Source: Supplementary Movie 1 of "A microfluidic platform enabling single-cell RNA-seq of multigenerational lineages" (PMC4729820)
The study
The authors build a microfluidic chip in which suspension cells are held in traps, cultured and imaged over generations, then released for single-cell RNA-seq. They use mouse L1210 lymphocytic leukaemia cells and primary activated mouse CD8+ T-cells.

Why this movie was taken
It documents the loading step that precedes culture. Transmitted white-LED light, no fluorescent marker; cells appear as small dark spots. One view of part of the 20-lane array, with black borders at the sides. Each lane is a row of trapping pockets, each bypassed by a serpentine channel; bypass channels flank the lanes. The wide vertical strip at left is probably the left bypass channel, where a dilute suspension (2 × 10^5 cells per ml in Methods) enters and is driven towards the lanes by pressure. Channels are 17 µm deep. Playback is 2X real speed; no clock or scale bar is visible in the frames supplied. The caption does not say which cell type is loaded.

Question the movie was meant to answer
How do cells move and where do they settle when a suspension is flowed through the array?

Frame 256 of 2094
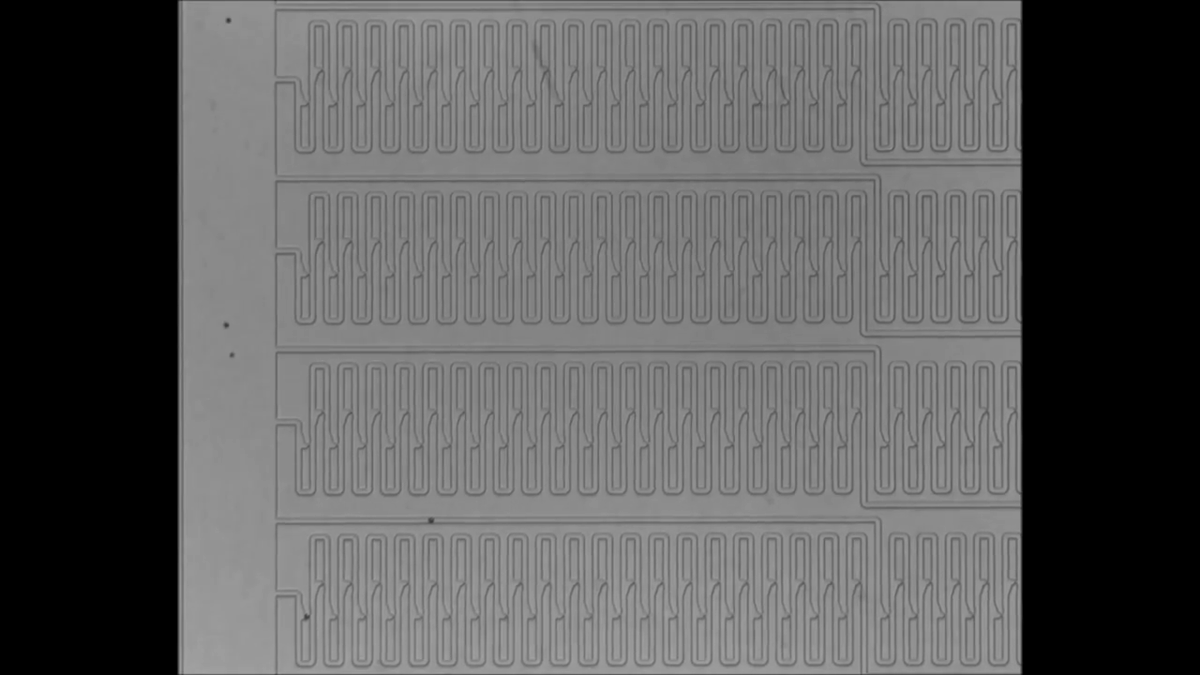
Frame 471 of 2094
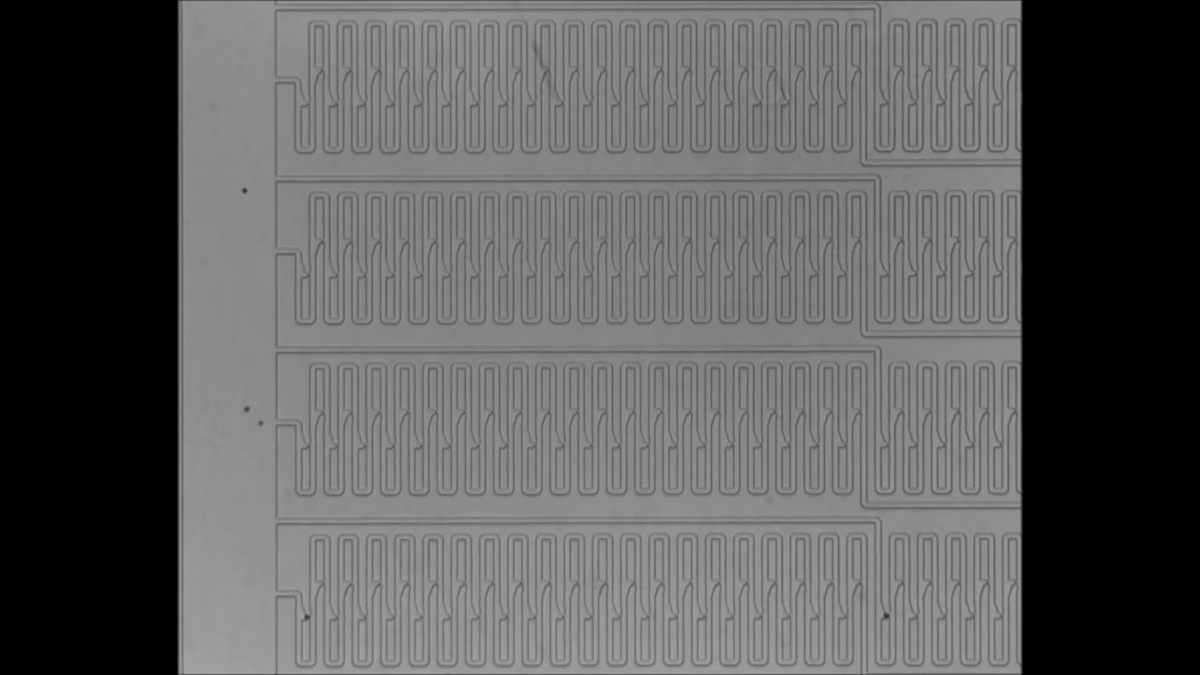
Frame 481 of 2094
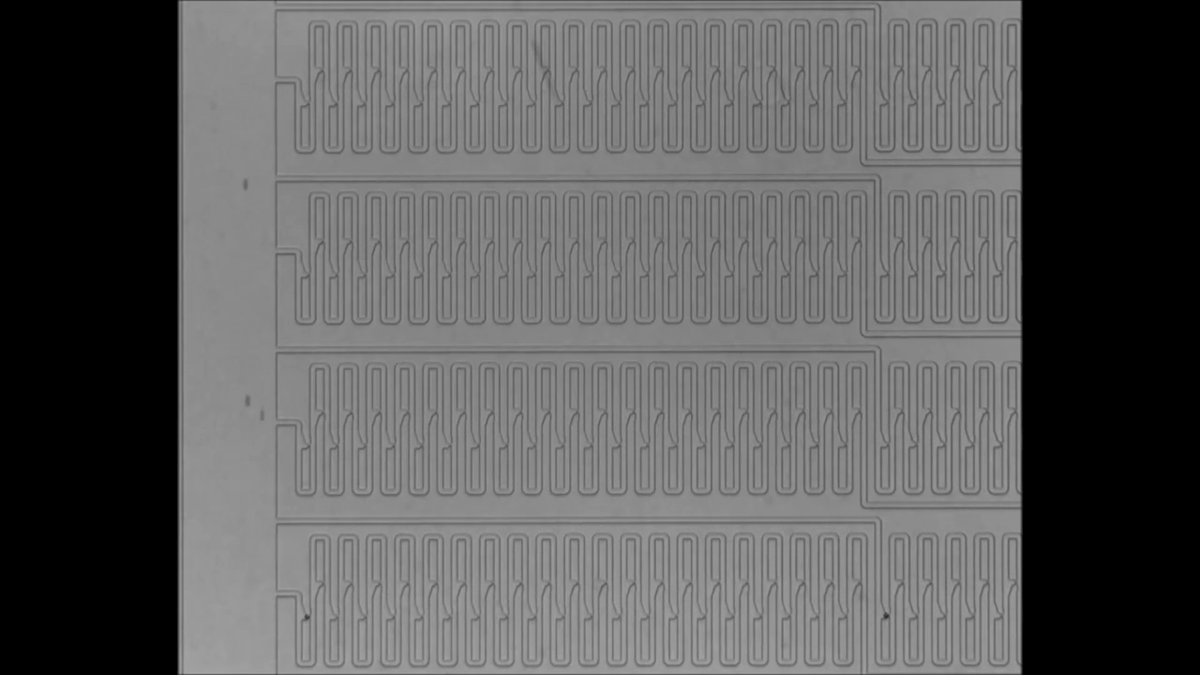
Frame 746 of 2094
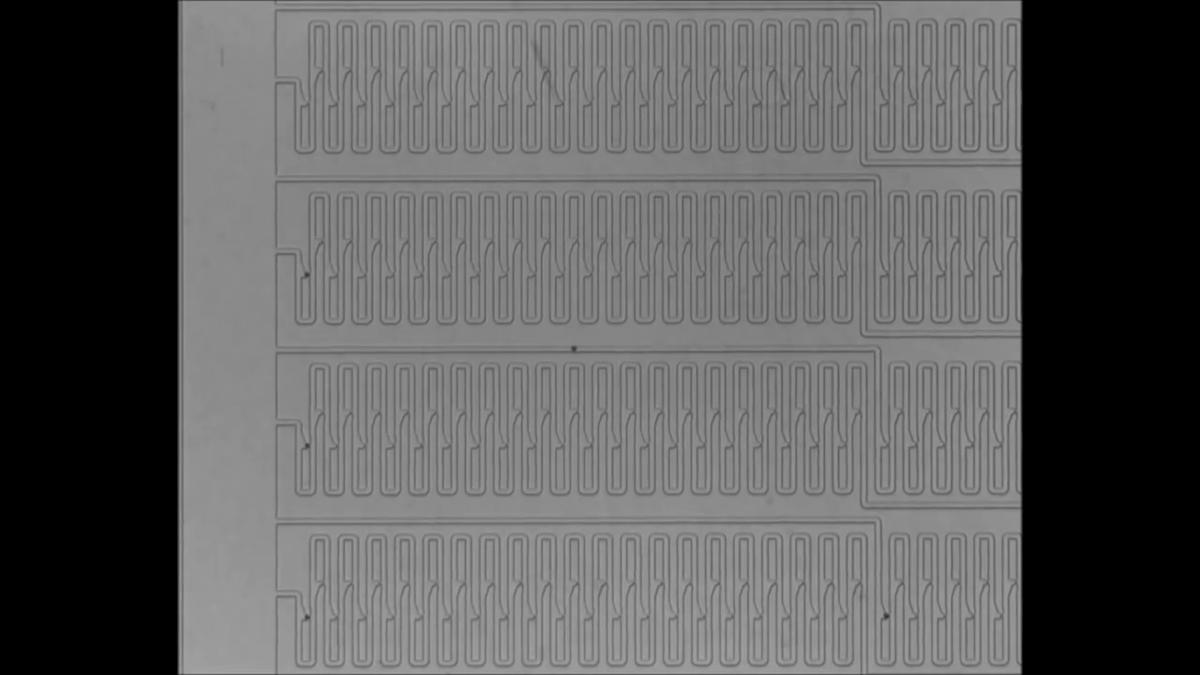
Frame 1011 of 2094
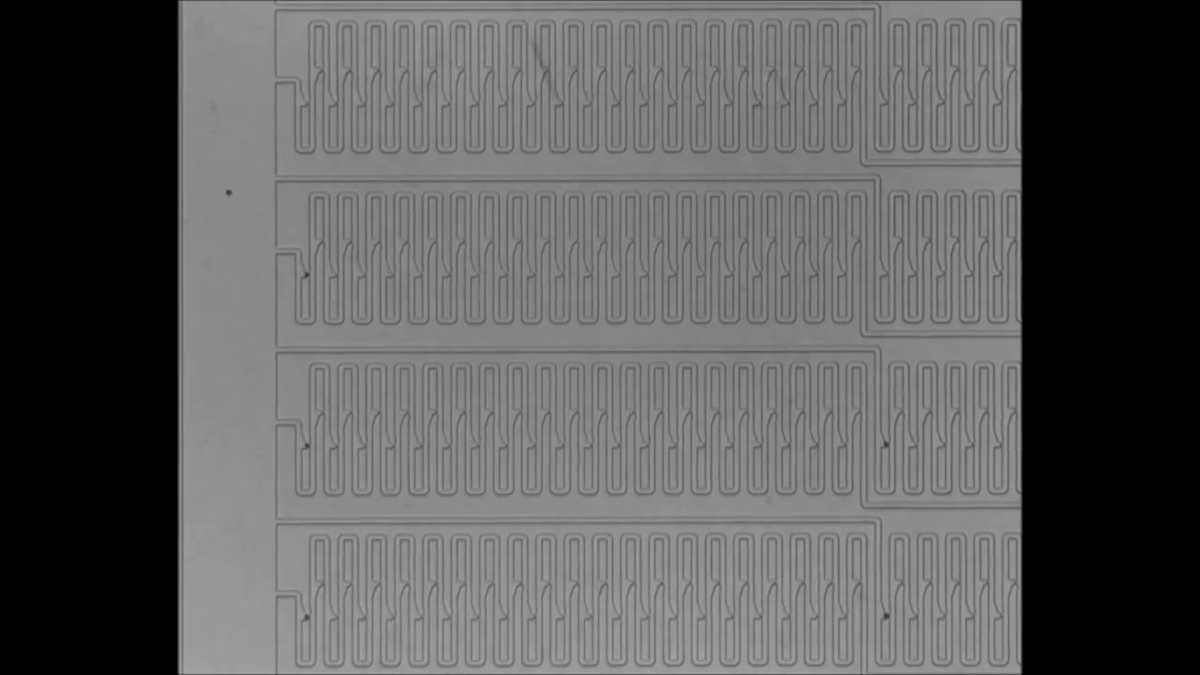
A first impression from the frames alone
Overall drainage into the lanes looks unchanged after cells are captured, which weakens the self-sealing explanation for one cell per entrance. With one to three pockets filled (frames 256 to 598), the third cell's distance from the closed wall grew at about 0.0014 to 0.0015 per frame. With four or five filled (837 to 1374), the large held cell moved from about 0.4 to 0.9 of the channel width, again about 0.0015 per frame. The notes left open that a lodged cell might reduce inflow at its own entrance and so send later cells elsewhere. A large reduction should have lowered the sideways pull. Inference: each lane contains many pockets and loops in series, so plugging one gap probably adds little to total resistance; diversion at a plugged pocket would act inside the lane, not at its entrance. This favours timed holding as the cause of even filling. Caveats: the two cells were beside different entrances, the vacant entrance nearest each may dominate, and kick strength could compensate.

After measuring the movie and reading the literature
Filled traps do not shut their lanes
In this one loading movie, particles beside lanes that had already caught a cell were still drawn sideways towards them, so full lanes do not close themselves; cells were instead steered to empty lanes by back-and-forth flow, as the authors state.

When a lane of this chip catches a cell, does it stop drawing fluid, so that the next cell goes elsewhere? The first reader thought not, because one cell waiting in the supply channel drifted towards the lanes at the same rate before captures as another did after.

That evidence is weaker than it looks. The two rates do agree, 0.00140 and 0.00142 per frame, as fractional growth of distance from the closed wall; in channel widths they are about 0.0009. But two other early cells ran at 0.00168 and 0.00208. The late cell also waited beside a vacant entrance, so filled lanes supplied only 5-19% of its expected pull, and no duct speed is available to check its driving flow for most of that time. At matched positions the pair's ratio is 0.90-1.08.

A better test comes later, when six or seven of the eight visible pockets are full. Three of 3 tracks passing filled entrances, one of them a very dim particle, are still pulled towards the lanes. Their raw drift is lower than before, but cells in lane ducts also moved more slowly, 1.98 against 2.7-2.9 pixels per frame. Normalised by duct speed in the same frames and a simple sink model, pull is 3.7-5.5 in three early cells and 4.5-6.1 in the three later tracks. A simulated 50% loss would have been recognised. The test has limits: the fit is offset by about 20%, and late duct speed comes from the top lane only. If lane height alone explains the slower duct, a loss of 7-25% is possible. Closure and large loss are excluded in this movie; a moderate loss is not.

Movie 2 agrees qualitatively: cells keep reaching farther pockets after many earlier ones are occupied. Movies 3 and 4 cannot test this.

The likely mechanism is ordinary hydraulics, and it is inferred. The paper simulates flow passing around a filled pocket; with about 40 pockets in series, one plug should add only a few per cent to resistance. A published simulation of serial traps finds the flow ratio altered only at filled sites.

Even filling is explained by steering. All 8 of 8 entries were into vacant lanes, and in 4 of 4 cases where the next cell was already waiting, it was moved to its own vacant entrance after the previous entry. The intent is not visible, but Supplementary Note 1 says pressure is toggled for this purpose.

The conclusion is broadly right, the cited pair does not establish it, and the mechanism is the authors' own.

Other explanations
1. Strong self-sealing at the filled lane's mouth. For: raw late drift is 20-35% lower, and the large late cell has low model-normalised drift. Against: 3 of 3 tracks still pulled beside filled entrances; a 50% injected loss would have been returned as 39% but -20% was found; Movie 2. About 3%.

2. Moderate loss, about 10-25%. For: worst-case rescaling gives 7-25%. Against: direct fit shows no loss; series geometry predicts 2-3%. About 12%.

3. Stronger kicks or supply pressure hid a large loss. For: drive varied, and drift is faster in the downward phase (0.0019-0.0024 vs 0.0013-0.0021, 4 of 4 tracks). Against: duct speed was lower late. About 4%, overlapping rival 1.

4. A distant vacant entrance does all the pulling. Against: in the model pull dies within about one channel width, yet 2 of 2 particles drift at y 319-514 with every local entrance filled. Entrances outside the view are unknown. About 3%.

5. Even filling by chance or by selection of a good demonstration movie, without steering. Against: 4 of 4 repositionings. Cannot be excluded from 8 entries in one chosen movie; the paper states steering. About 3%.

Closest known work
Nearest: PMC4729820 (source, opened): same device and movie; states toggled loading and simulates diversion at a filled trap. Left as new: only a rough in-movie check that lanes still draw fluid after capture.
PMC9416254 (passages opened): simulation of five traps in series; only filled sites change flow ratio (1.645 to about 0.753), others stay 1.643-1.646. Same local diversion; differs in being simulation, with no entrance inflow.
PMC6187321 (passages opened): occupied site sends the next cell through the bypass. Same principle; different device, not lane inflow.
PMC4070438 (passages opened): recounts occupancy-raised resistance at single traps. Differs: no lane-level test.
PMC6235965 (passages opened): automated active loading with flow reversal after overshoot, shared authors. Same flow control idea; different device.

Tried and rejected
Comparing raw mean rates: depends on position and on which cell is chosen. Constant pressure: rejected by duct speeds. First sink fit used one average duct speed per track and gave -12%; replaced by same-frame duct speeds, -20%. Tight upper limit on loss: withdrawn, because the fit has a systematic offset of about 20% and duct speed may depend on lane height. Lateral pull independent of kicks: not supported (sampling every fourth frame mixes some reversals). Second cell through a filled lane: none in Movie 1. First detection run failed for memory, redone. Automatic pocket counts gave walls, not pockets; counted by eye.

